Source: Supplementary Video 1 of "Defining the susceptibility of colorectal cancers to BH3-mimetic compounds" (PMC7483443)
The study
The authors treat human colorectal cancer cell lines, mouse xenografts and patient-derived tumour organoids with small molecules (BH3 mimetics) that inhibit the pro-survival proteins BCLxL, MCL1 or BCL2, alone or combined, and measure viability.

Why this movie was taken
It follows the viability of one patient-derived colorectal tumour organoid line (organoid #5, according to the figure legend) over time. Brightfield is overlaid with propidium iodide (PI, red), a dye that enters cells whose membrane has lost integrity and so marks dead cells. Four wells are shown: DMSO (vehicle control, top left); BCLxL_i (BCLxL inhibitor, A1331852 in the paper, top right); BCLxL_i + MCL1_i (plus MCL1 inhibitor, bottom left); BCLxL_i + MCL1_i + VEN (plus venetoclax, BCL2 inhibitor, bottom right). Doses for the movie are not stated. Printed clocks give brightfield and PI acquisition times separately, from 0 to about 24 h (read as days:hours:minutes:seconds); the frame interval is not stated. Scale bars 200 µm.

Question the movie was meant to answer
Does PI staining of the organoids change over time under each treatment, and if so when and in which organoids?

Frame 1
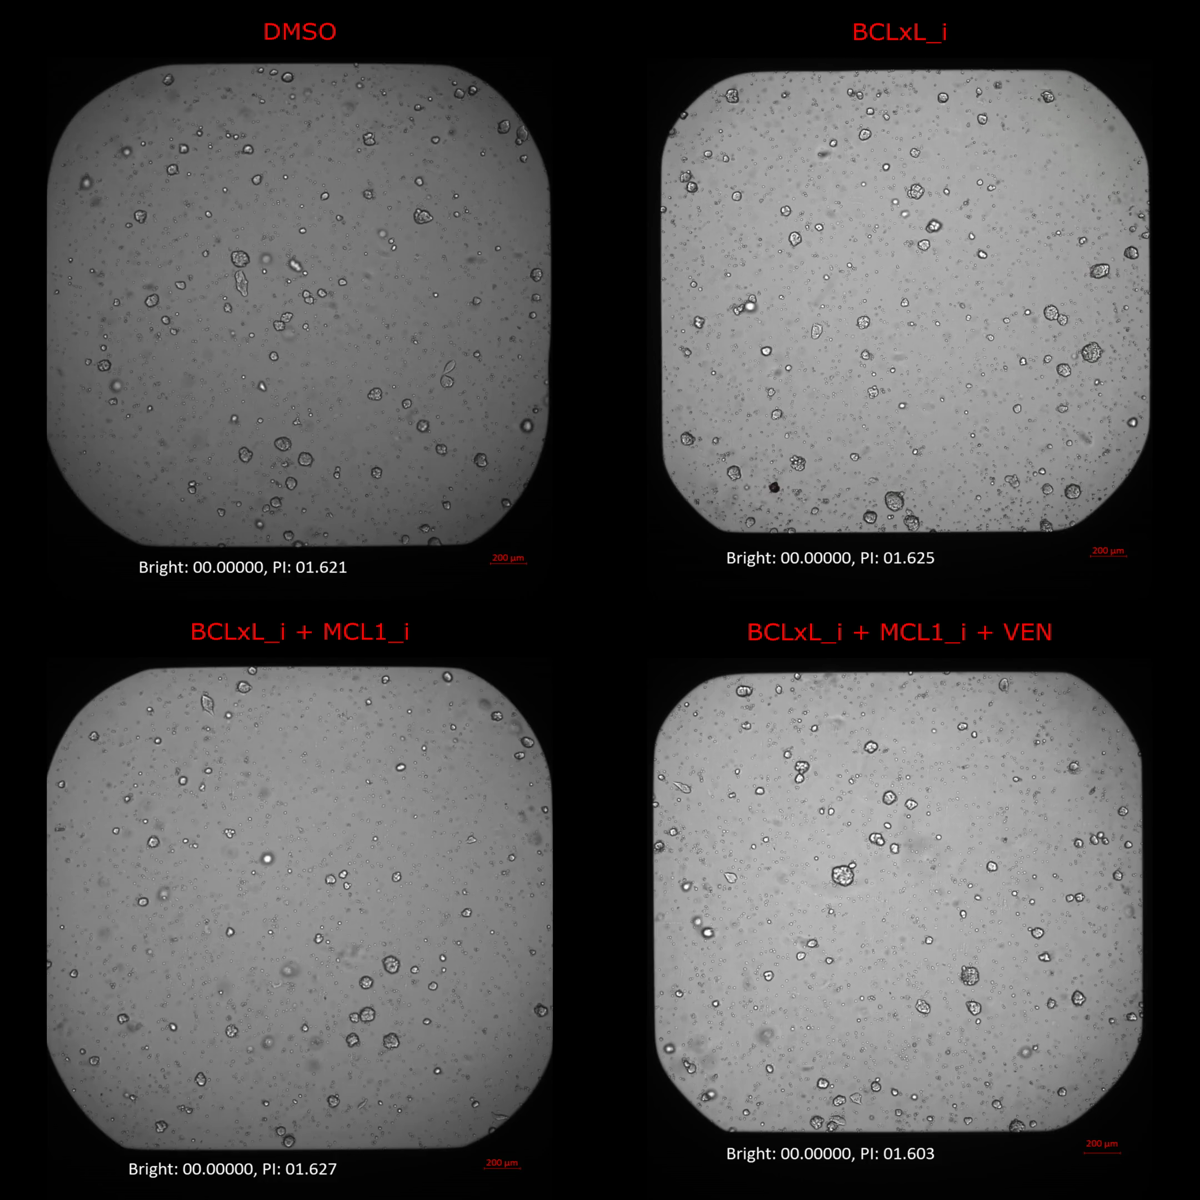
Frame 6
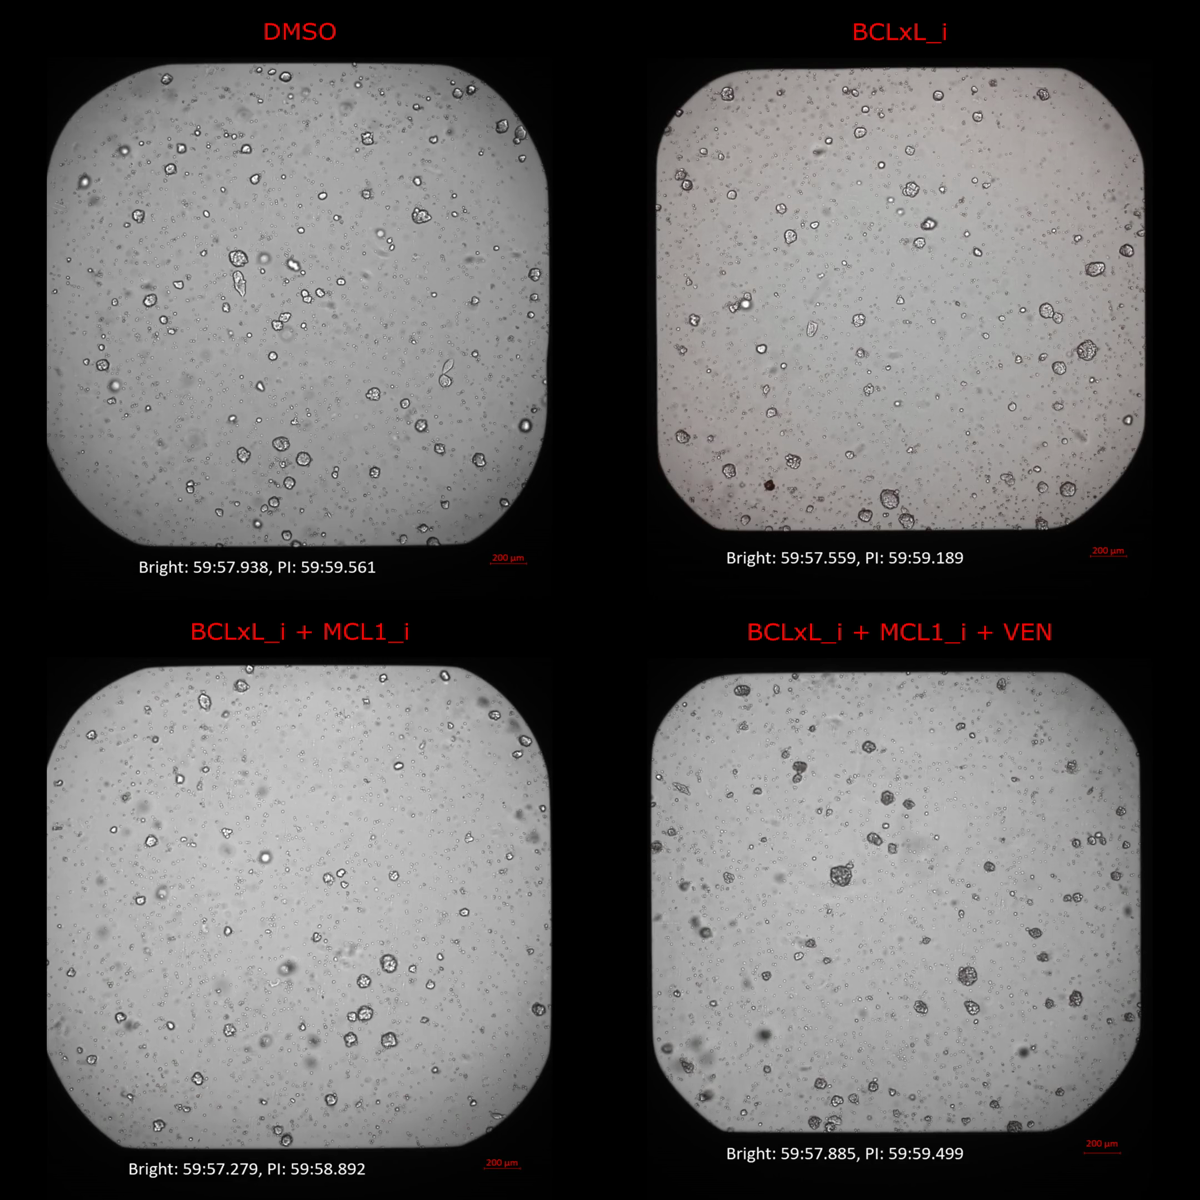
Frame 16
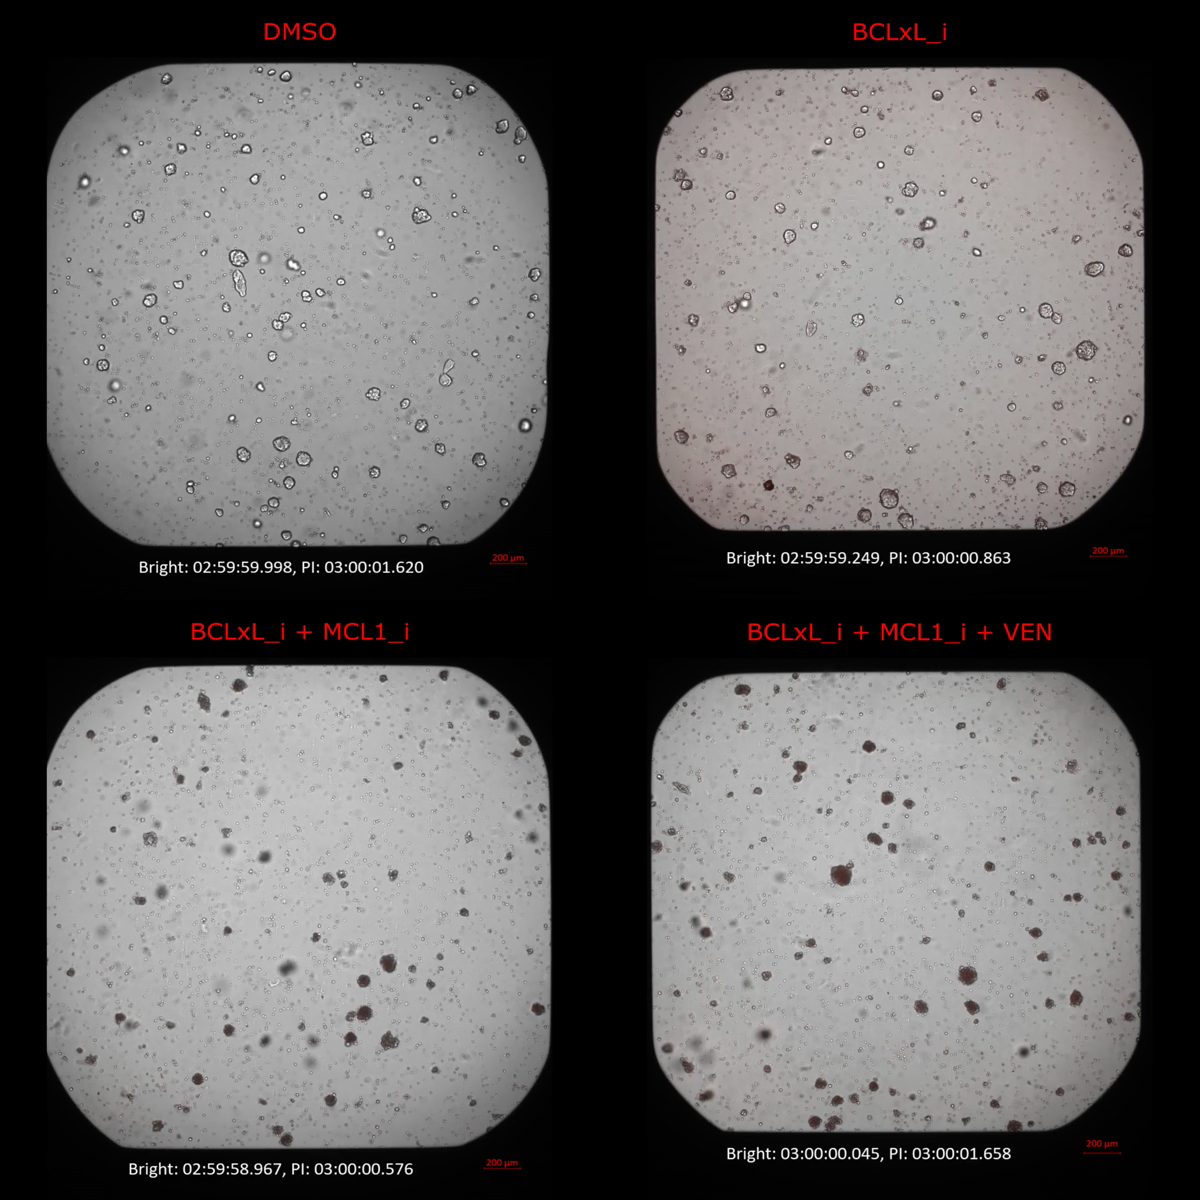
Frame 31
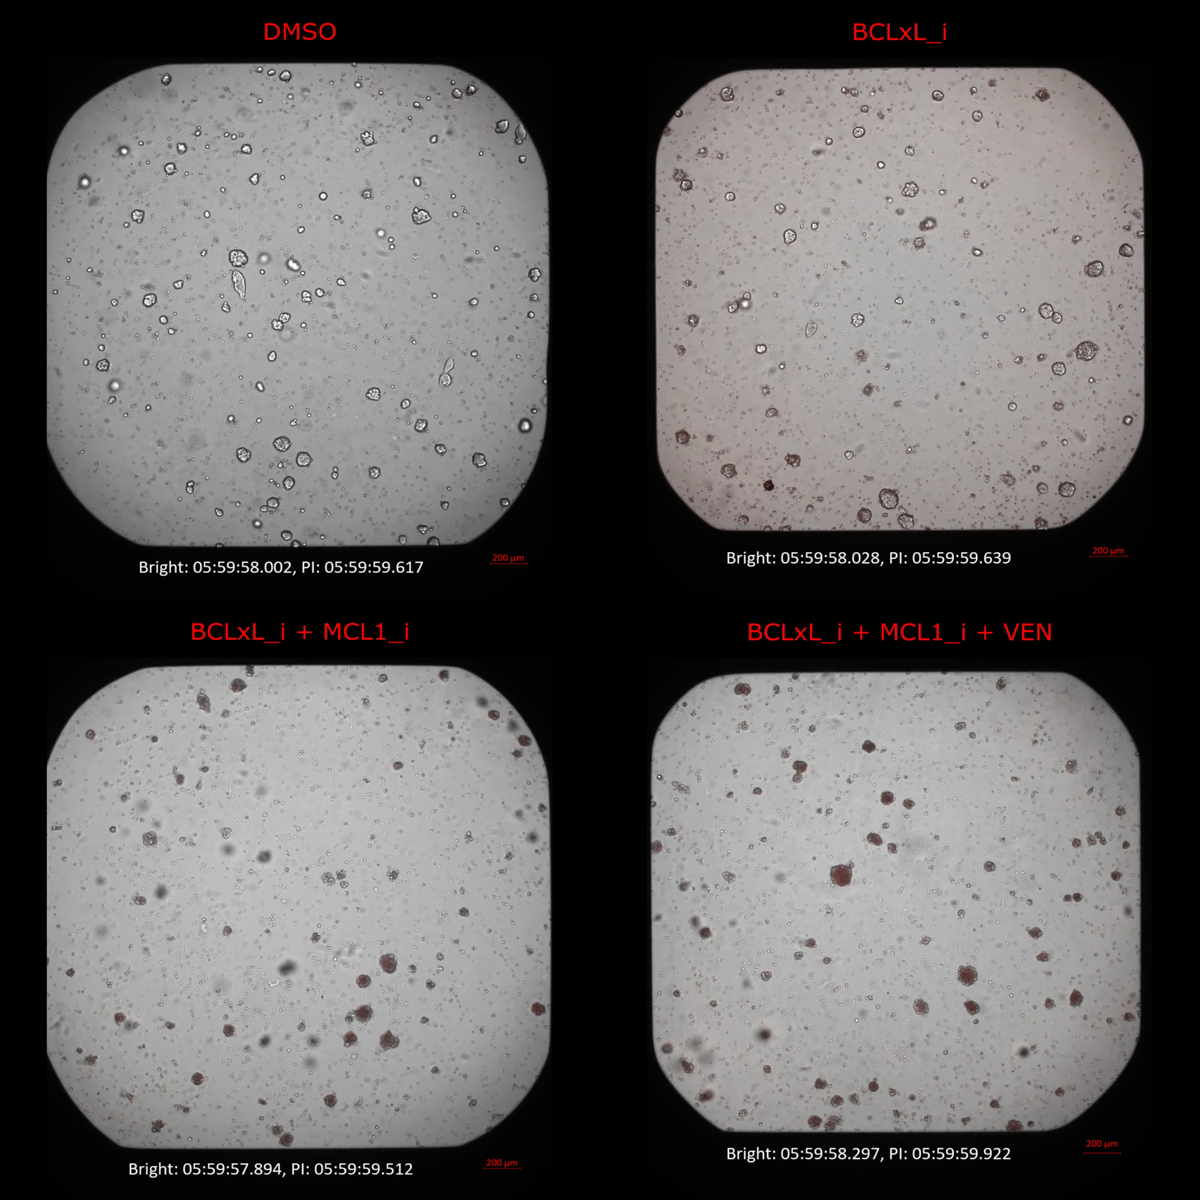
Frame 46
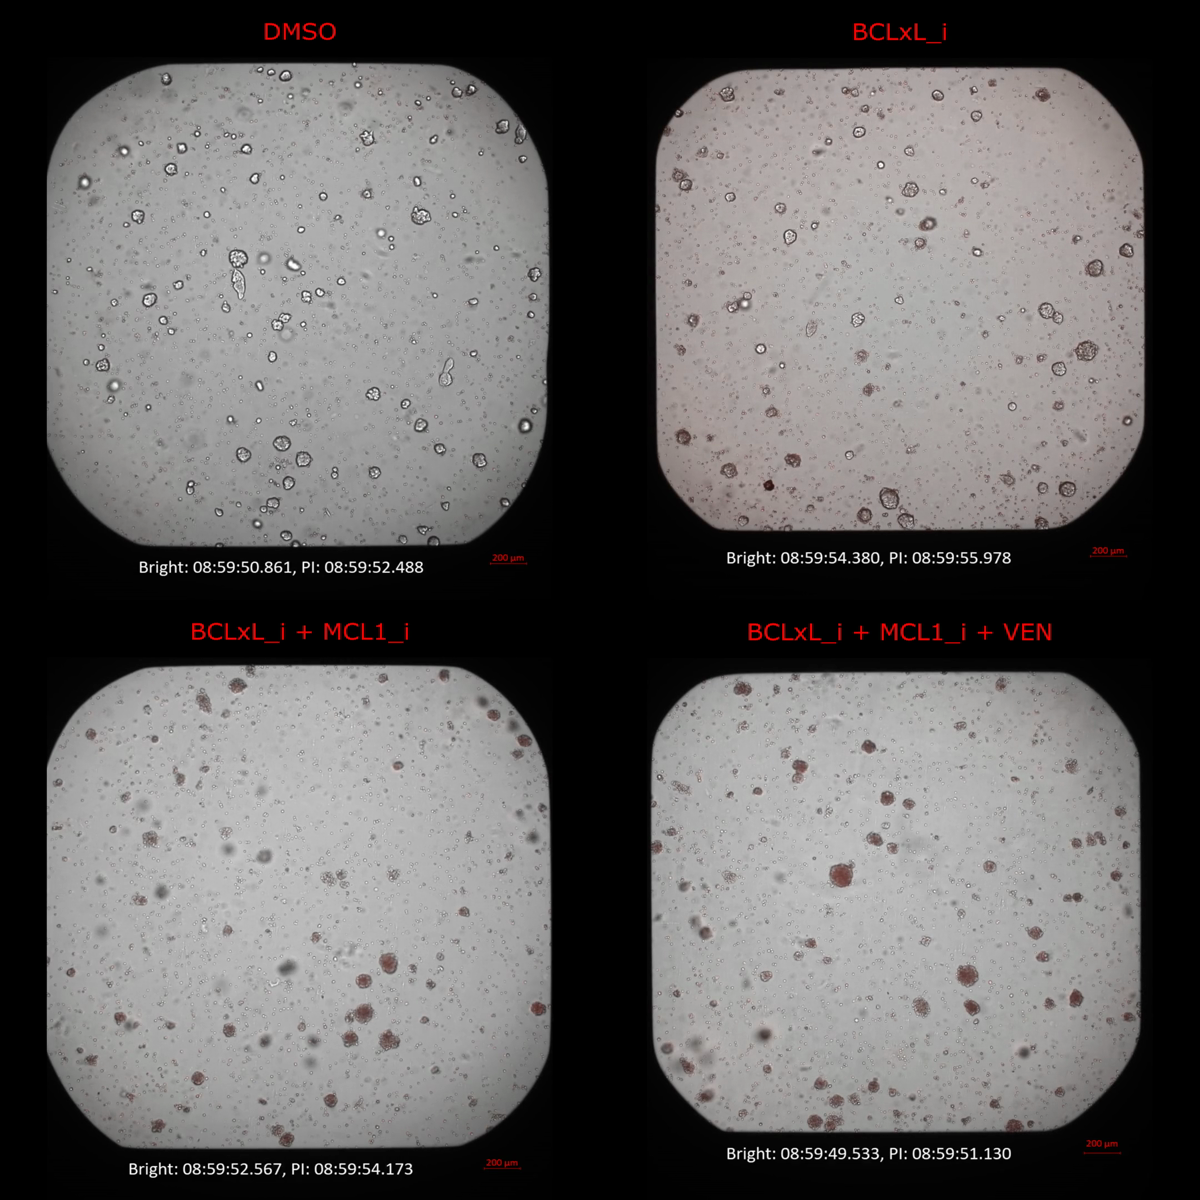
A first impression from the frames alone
Near-synchronous optical collapse of whole organoids within one hourly step, before or as PI enters. Seen: triple-combination organoids turn from pale and refractile to dark and granular between 0 and 1 h, with PI by 2 h. Under BCLxL_i + MCL1_i the same switch falls between 1 and 2 h, with faint PI in a few organoids at 2 h and more by 3 h. Organoids across each well switch within about one hourly step, unlike the day-long asynchrony under BCLxL_i alone. Known: losing enough pro-survival capacity lets BAX and BAK permeabilise mitochondria quickly. Inference: these cells may sit very close to the apoptotic threshold, so drug penetration adds little delay even in large clusters, and brightfield darkening could serve as a label-free early death readout. Out-of-focus objects in the triple well also darken, so a focal shift may contribute. The delay between drug addition and clock zero is not given.

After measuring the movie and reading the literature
Drug-hit tumour organoids darken before or with dye
When two or three survival proteins are blocked together, all measured colorectal tumour organoids (93 of 93, in two wells) turn from bright to dark within about two to three hours, in just over half of them at least one hourly image before any death dye shows and in nearly all the rest in the same image.

Cause first: whether this darkening is apoptosis was not tested in these organoids. There is no caspase or mitochondrial reporter, no BAX/BAK-deficient organoid, one well per treatment and no record of when drug was added.

What is seen is strong. In this patient line, healthy organoids are bright, clear-edged beads. With BCLxL, MCL1 and BCL2 inhibited, 48 of 48 measured organoids turned dark and granular; with BCLxL and MCL1 inhibited, 45 of 45 did. In vehicle 1 of 56 did, and with BCLxL inhibitor alone 8 of 49. Most of the triple well made its largest change in the first hour (38 of 48) and most of the double in the second (37 of 45). The change usually spreads over part of two hourly images, so "one step" is a little too strong. Nor is it a physical collapse: large organoids keep their area for six hours.

Darkening comes before visible dye in 55 of 93 organoids, in the same image in 37, and after it in 1. A stricter red level gave longer lags, so the lag cannot be fixed from a display overlay.

Focus drift is unlikely. Debris stays as sharp as in vehicle during each well's main change, though two other intervals were less clean. The blurriest organoids darken in drug wells (24 of 24) but not in vehicle (0 of 14). The paper's stills show dark organoids with little red in a second patient line and under BCLxL inhibitor plus venetoclax.

Fast death that alters light scatter before or as membranes leak fits best. Support for apoptosis is indirect: ATP is nearly gone at 24 h, killing needs BAX/BAK in HCT116 cells, and the same drugs engage BAX within assays at 2-4 h there.

The first reader's wider inferences do not hold up. Larger organoids darkened later in the double well (Spearman 0.65, n=45), though not in the triple (0.13, n=48), so size is not irrelevant. The dose is hundreds of times the IC50, so near-synchrony does not reveal closeness to a threshold.

The paper reports rapid killing by dye and displays dark organoids, but does not describe or time the darkening. The nearest other paper already scores colorectal organoid death from brightfield texture. What is left is the hourly order in one line, and a half-hour lead of the triple over the double that unequal dosing times could explain.

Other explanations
1. Focus shift: about 4%. For: the blurriest organoids darken (12/12 per combination well); double debris correlation dipped to 0.88 at 0-1 h; triple fine detail fell between 1 and 3 h. Against: debris matches DMSO in each well's main darkening step; blurry DMSO organoids do not darken, 0/14; the change is persistent.

2. Illumination or display scaling: about 1%. For: first image dimmer in the left wells. Against: local normalisation; DMSO, equally affected, gives 1/56.

3. PI colour or overlay makes the darkness: about 5%. For: red is present in the same image in 37/93. Against: 55/93 dark first; dark, barely red organoids in the stills. PI below the display threshold cannot be excluded.

4. Non-apoptotic drug effect on optics (e.g. osmotic, direct membrane damage): about 8%. Against: ATP loss and HCT116 BAX/BAK dependence. Not tested in organoids.

5. Double-versus-triple timing difference: a different dosing-to-imaging delay or well effect is at least as likely as venetoclax.

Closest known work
PMC7483443 (opened; source): same movie and stills; rapid PI-defined killing, darkening visible but not described.

PMC8724556 (opened, passages; nearest other paper): colorectal patient organoids scored live/dead from brightfield texture and morphology and compared with DRAQ7 (14/18 agreement with experts, 11/18 with DRAQ7), on days 0, 1, 3, 7. Same: brightfield reports organoid death without dye. Differs: no BH3 mimetics; no hourly order.

PMC9645660 OrganoID (opened, passages): brightfield tracking with PI under gemcitabine every 4 h; shape and area, not darkening.

PMC10060271 OrBITS (opened, few passages): label-free kinetic organoid monitoring; nothing on darkening in what I read.

PMC6748112 (opened, passages): A-1331852 + S63845 in HCT116, BAX oligomerisation assayed at 2 h, cytochrome c release at 4 h. Same drugs and hour-scale; 2D, no brightfield.

PMC8630104 (opened, two passages): BCL-XL dependence in CRC; no such imaging found.

PMC9175957 (title and opening only): same-day apoptosis assay in myeloma.

Left as new: the hourly order of darkening and visible PI in organoid #5 under two drug combinations, and the timing difference between two wells.

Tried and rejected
Focus drift (a check and blurriest-quartile count): unlikely, with the adverse values given above. Illumination: rejected. PI overlay as sole cause (Figs 1f, S4a): unlikely. Shrinkage: not found. My first claim that darkening leads PI by 1-2.5 h in nearly all organoids: dropped, since a sensitive red criterion gives 55/93 first and 37/93 same image. My first claim that size matters little: dropped for the double well. Under BCLxL_i alone, a small 1-2 h dip (p about 7e-11 vs DMSO on organoids, one well each): not relied on, because that well has a red haze and all 8 organoids dark at 2 h already carry red, so order there is uninformative. Literature searches found no direct match; titles and abstracts only.

